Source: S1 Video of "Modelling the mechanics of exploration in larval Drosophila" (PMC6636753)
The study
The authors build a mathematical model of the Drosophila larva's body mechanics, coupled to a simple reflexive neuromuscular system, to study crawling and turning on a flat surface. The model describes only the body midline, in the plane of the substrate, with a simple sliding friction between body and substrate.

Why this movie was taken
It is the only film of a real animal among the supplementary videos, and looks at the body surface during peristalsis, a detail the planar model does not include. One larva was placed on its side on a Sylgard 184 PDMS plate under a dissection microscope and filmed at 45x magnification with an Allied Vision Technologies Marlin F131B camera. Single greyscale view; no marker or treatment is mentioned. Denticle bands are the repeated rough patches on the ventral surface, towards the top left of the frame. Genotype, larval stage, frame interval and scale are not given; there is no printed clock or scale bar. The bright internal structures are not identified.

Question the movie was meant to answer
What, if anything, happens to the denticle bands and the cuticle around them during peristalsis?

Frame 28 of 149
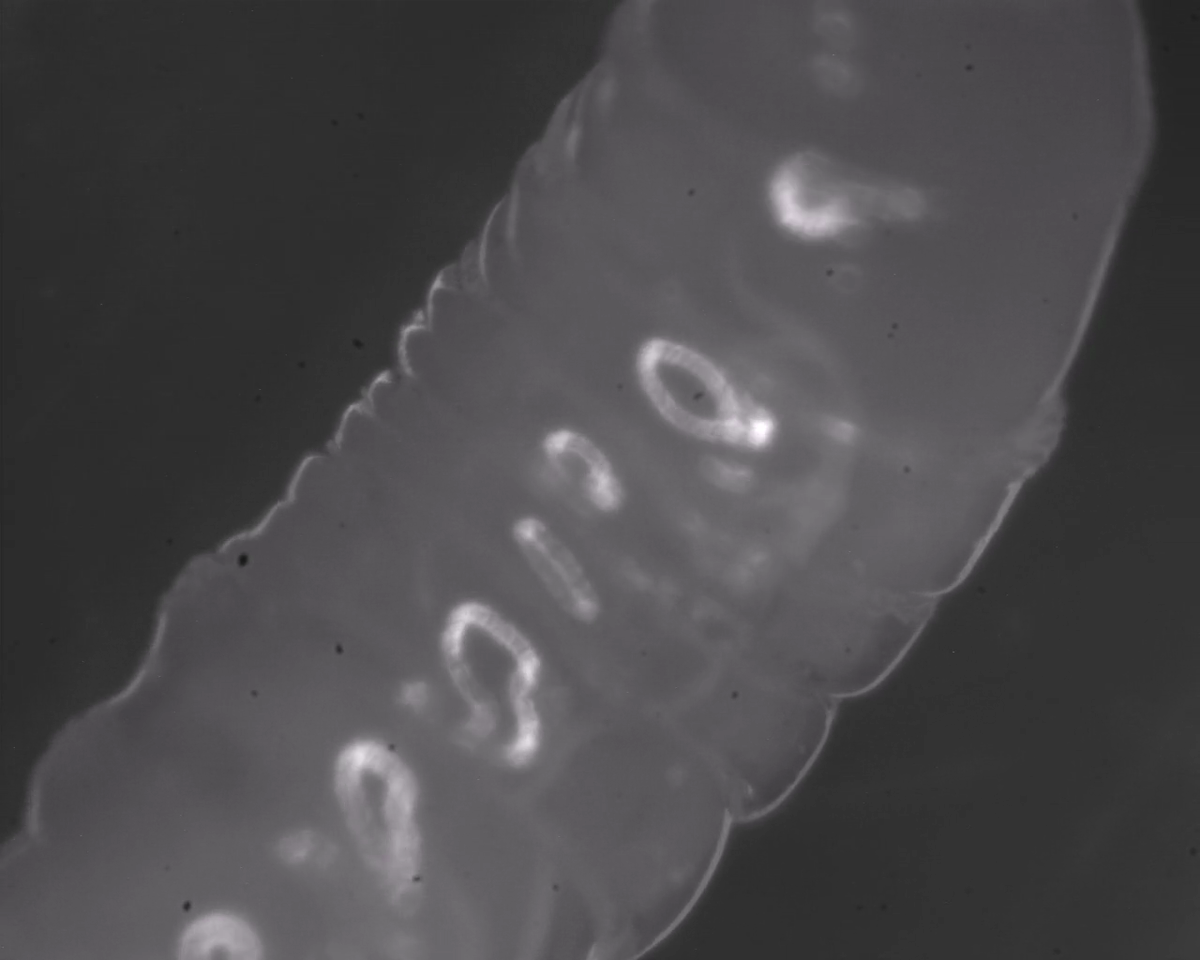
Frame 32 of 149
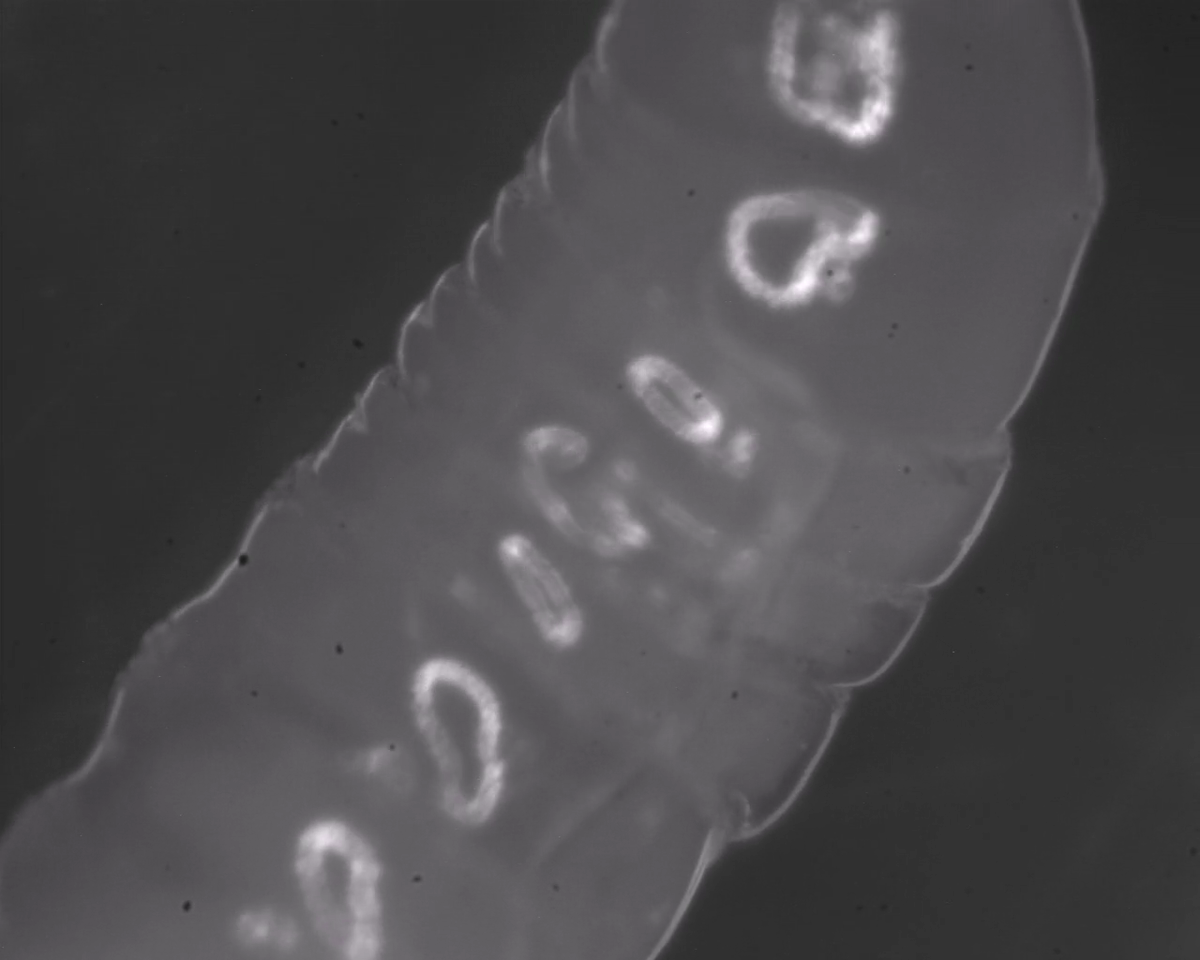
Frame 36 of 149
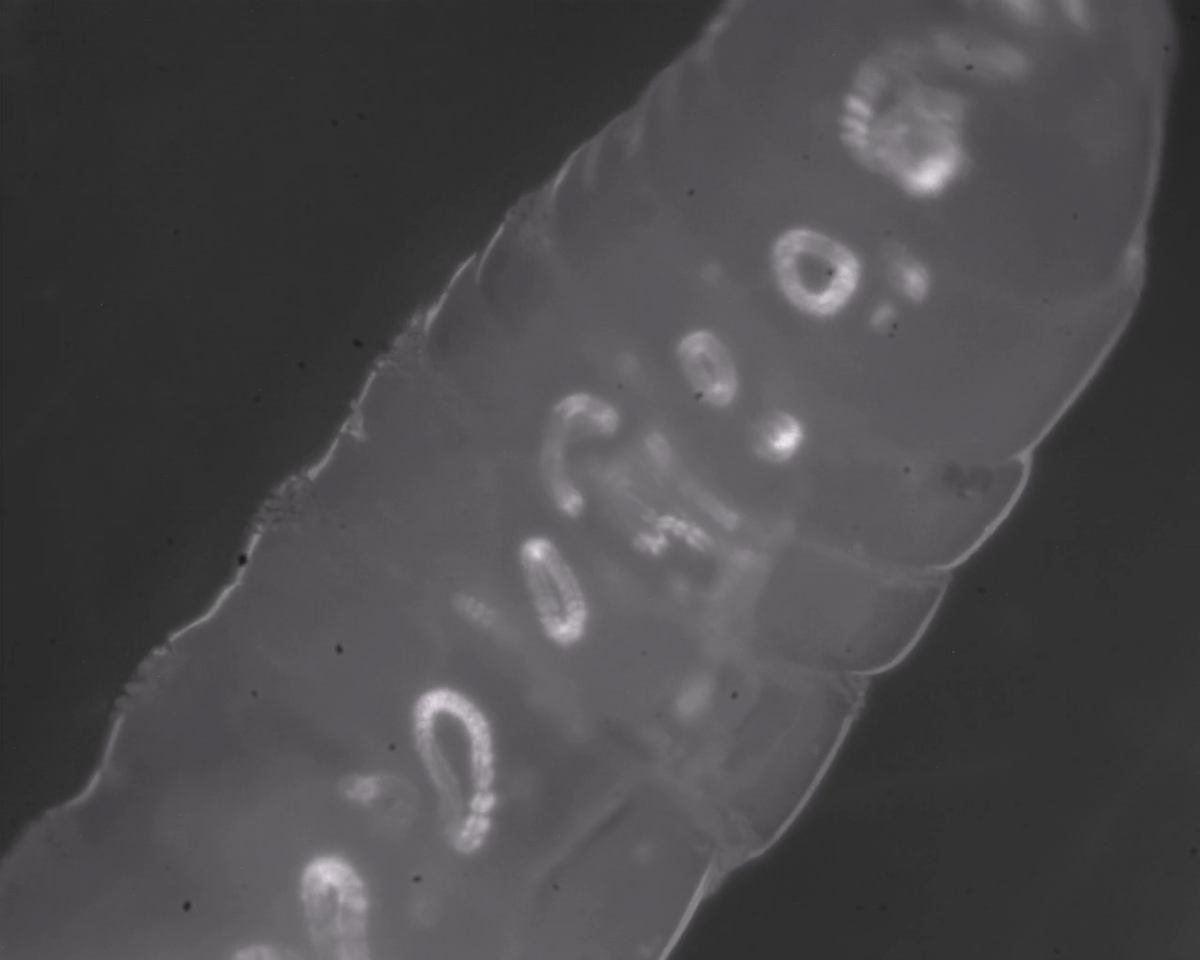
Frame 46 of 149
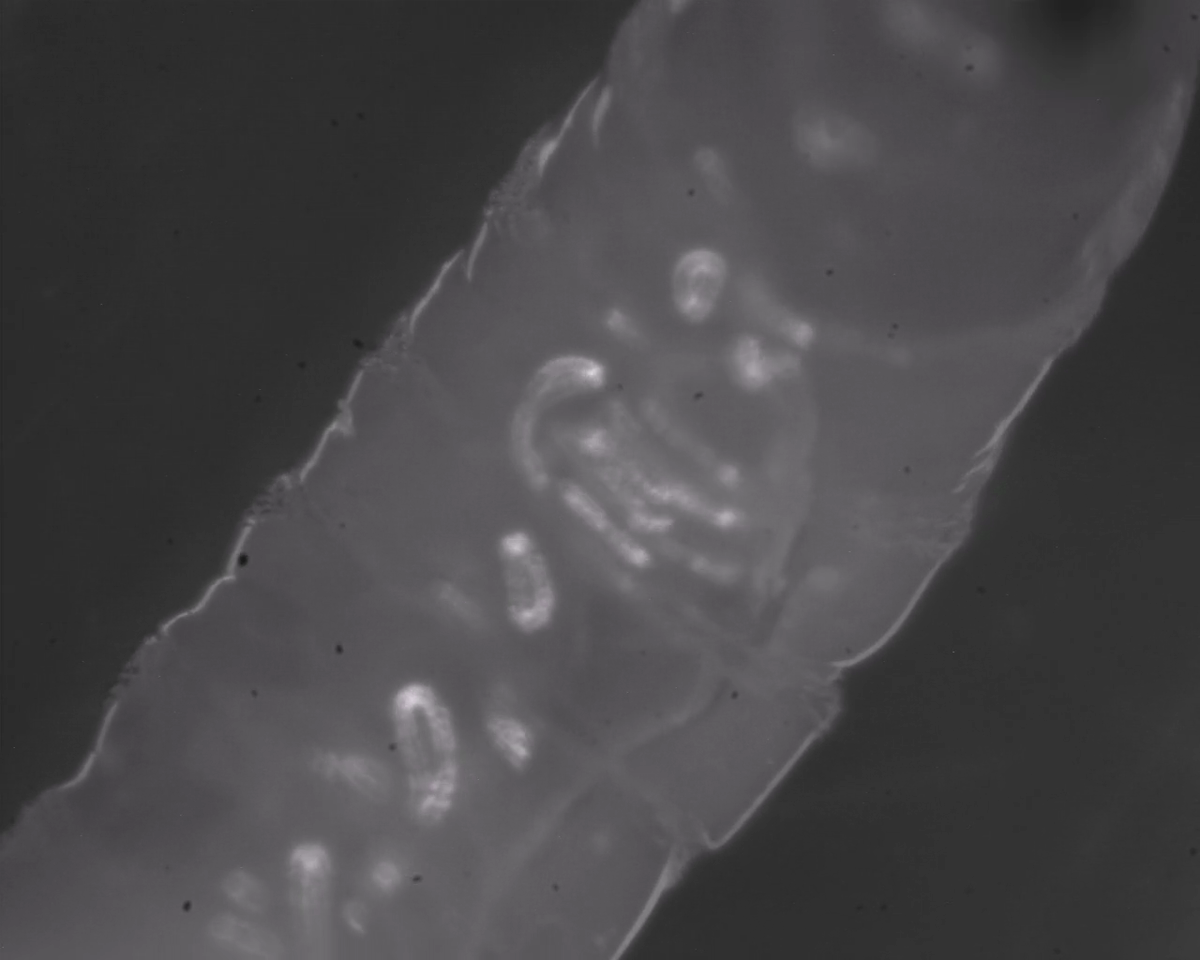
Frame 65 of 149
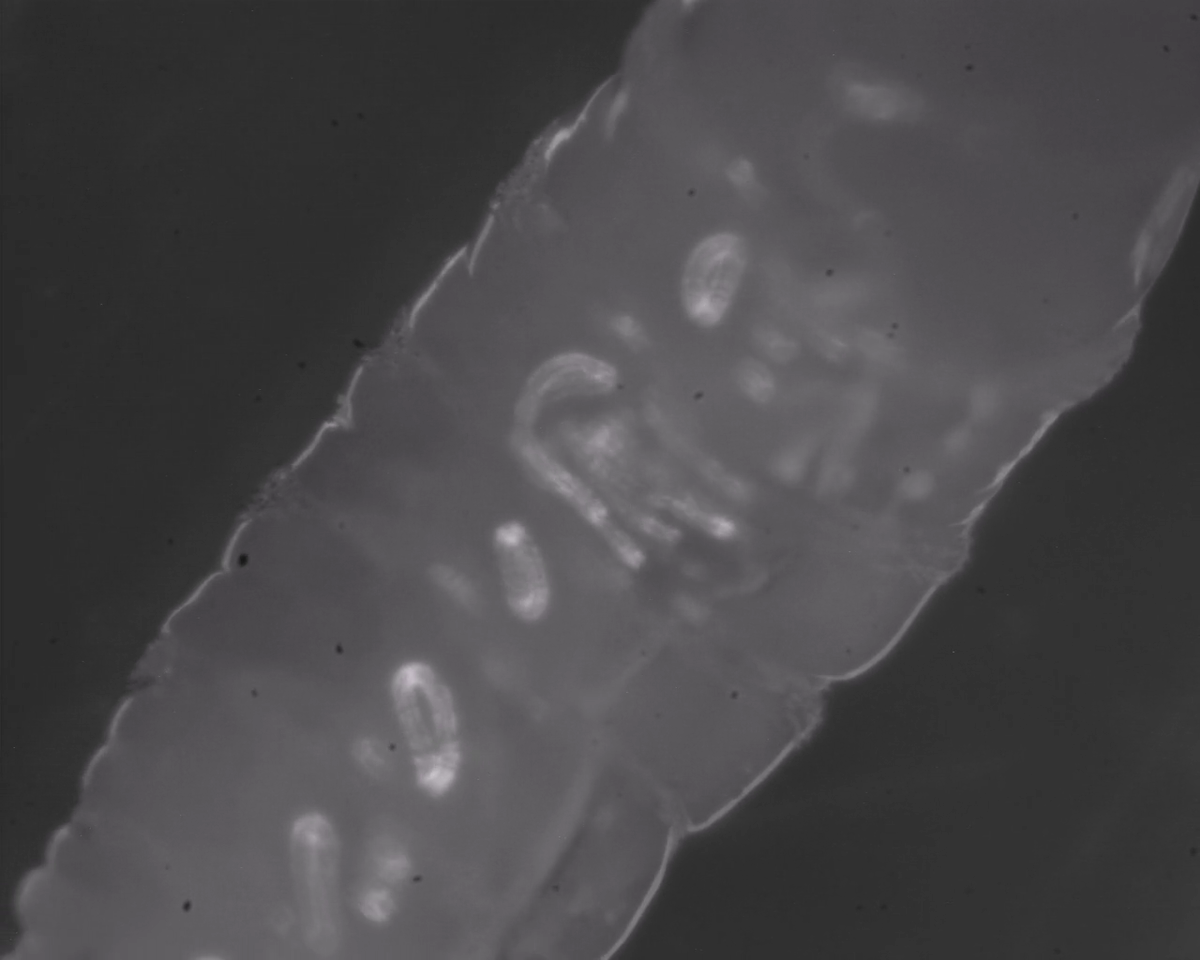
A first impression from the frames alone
Ventral folding occurs although the ventral surface is not the side resting on the plate. Seen: full tucking and release of bands repeats three times while the ventral surface is in profile. Inference: the folding probably needs neither ventral ground friction nor denticle anchorage, and comes from the body itself: muscle shortening, internal pressure and patterned cuticle stiffness. Waves also recur about every 50-55 frames without normal ventral contact, which suggests such contact is not needed to start each wave. A liquid film or contact on the lower flank could still load the cuticle.

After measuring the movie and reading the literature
Belly folds form while a larva slips in place
In one fly larva lying on its side, four gripping bands on the belly narrowed and sank into folds in each of three muscle waves and came out again, although the bands held no visible ground and the animal ended where it began.

No movie here shows a larva free of all contact, or the same larva belly-down, so the claim that folding needs no ground at all could not be tested. What can be tested is whether a band must be planted to go through its fold.

A fly larva crawls by squeezing segments in turn, and the rough denticle bands on its belly are thought of as grips. In this film one larva lies on its side with the belly edge in profile. The first reader saw bands tuck and release three times. That holds. Surface relief rose from 1.2-1.7 px at rest to 3.0-4.7 px at six belly sites in each of three waves. Following four bands, visible width shrank in 12 of 12 passages, to between 6% and 38% of rest, as strips also show. Hand-set waypoints guided the tracks; an unguided tracker failed and a stricter threshold gave unreliable timing.

The animal also makes no net advance. Credible belly patches lie within about 20 px of where they started after three waves, while bands travel up to about 200 px and return. The blurred background is fixed, though it could in principle be on the optics.

My first reading, that bands unfold while sliding backward, did not survive the wider count. Two bands do so (6 of 6 passages, one by only 12 px), a third unfolds moving the opposite way (2 of 2 measurable), and one is almost still (3 of 3). Release thus does not depend on one direction of travel, and none of these bands visibly plants on anything.

The interpretation is partly supported. Planting of the band is probably unnecessary for folding. But the lower flank rests unseen on the plate, and the nearly still mid-body band narrows most, as a stuck region might. Some dorsal relief rises too, so special softness of denticle cuticle is not shown. Muscle shortening, pressure and stiffness are untested causes.

The source paper already reports the folding and the posture in its video caption and suggests a role in friction; in the passages read it does not mention folding without planting or the lack of progress. Later work shows bands inverting into pockets during real crawling, and floating larvae making waves without advancing, though far fewer per minute. The latter already answers most of the reader's second point and warns that contact may help start a wave.

What remains is a small new case, one larva and three waves: the fold cycle runs when nothing is visibly planted. Filming the belly edge of floating larvae would decide it.

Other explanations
1. Load from the hidden lower flank, or a liquid film, folds the cuticle. For: the animal lies on the plate; band 3 near s=650 is almost still and narrows most (0.06-0.13 of rest). Against: bands that travel 80-210 px also narrow; a body with no net push would also have a still middle. As a necessary cause about 20%; not excluded.

2. The animal is held or stuck out of view, which exaggerates folding. For: no net advance. Against: no restraint in the passages read; tissue on both sides of mid-body moves toward it. About 15%; would change size more than existence.

3. Active, band-specific muscle folding rather than passive buckling. No muscle readout; PMC11265794 refers to musculature responsible for sequestration. About 35% as a contributor.

4. Rolling or focus change hides the denticles. Against: the outline itself scallops and neighbouring smooth cuticle stays sharp. For: in the lower-left bands the texture blurs as the segment expands (e.g. frames 79-81, 133-135), so the exact release frame is uncertain there. Under 5% for the folding itself; affects timing.

5. Looped footage. Minimum difference 7.99 grey levels at any lag 20-79. Rejected.

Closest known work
NEAREST FOR FOLDING: PMC11265794 (eLife 2024, opened). Same: denticle bands invert into travelling pockets in swing and unfold afterwards, imaged from the side in three larvae. Differs: bands meet agarose, the animal advances, unfolding leads to planting.

NEAREST FOR THE INTERPRETATION: PMC9199175 (BMC Biol 2022, opened). Same: floating larvae (n=6) make waves without advancing; the authors conclude interaction with a substrate was not required for peristaltic motion. Differs: no cuticle folds in the passages read; far fewer waves when floating.

PMC9958210 (opened): larvae in lubricated tubes slip back after tail contraction; no band folding in the passages read.

Not opened: PMC3616270 (waves without sensory input, abstract); PMC13600696 (self-righting, abstract).

LEFT AS NEW: only the combination, in one larva, of repeated band folding in free profile with no net advance, and release in either direction of travel.

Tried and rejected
My first version said that bands unfold while sliding backward. Checking four bands narrowed this: true for bands 1-2 only, opposite for band 4, nearly still for band 3. Unguided band tracker: jumped bands, discarded. Threshold 8 for band width: inconsistent times, not used. Furrow counting: unstable, 0-4. Long-range template tracks: several mid-body and lower-left tracks lost their target, used only for the shape of motion alongside the kymograph. Folding as strictly ventral: not supported, dorsal relief at s=500 rises from 1.1 to 3.0-3.6 px. Dark specks as plate marks: rejected, they lie over the body too; the blurred streaks used instead could in principle be optical, so a fixed plate is likely, not proven. Rate comparison and head-or-tail direction of the wave: not possible here.

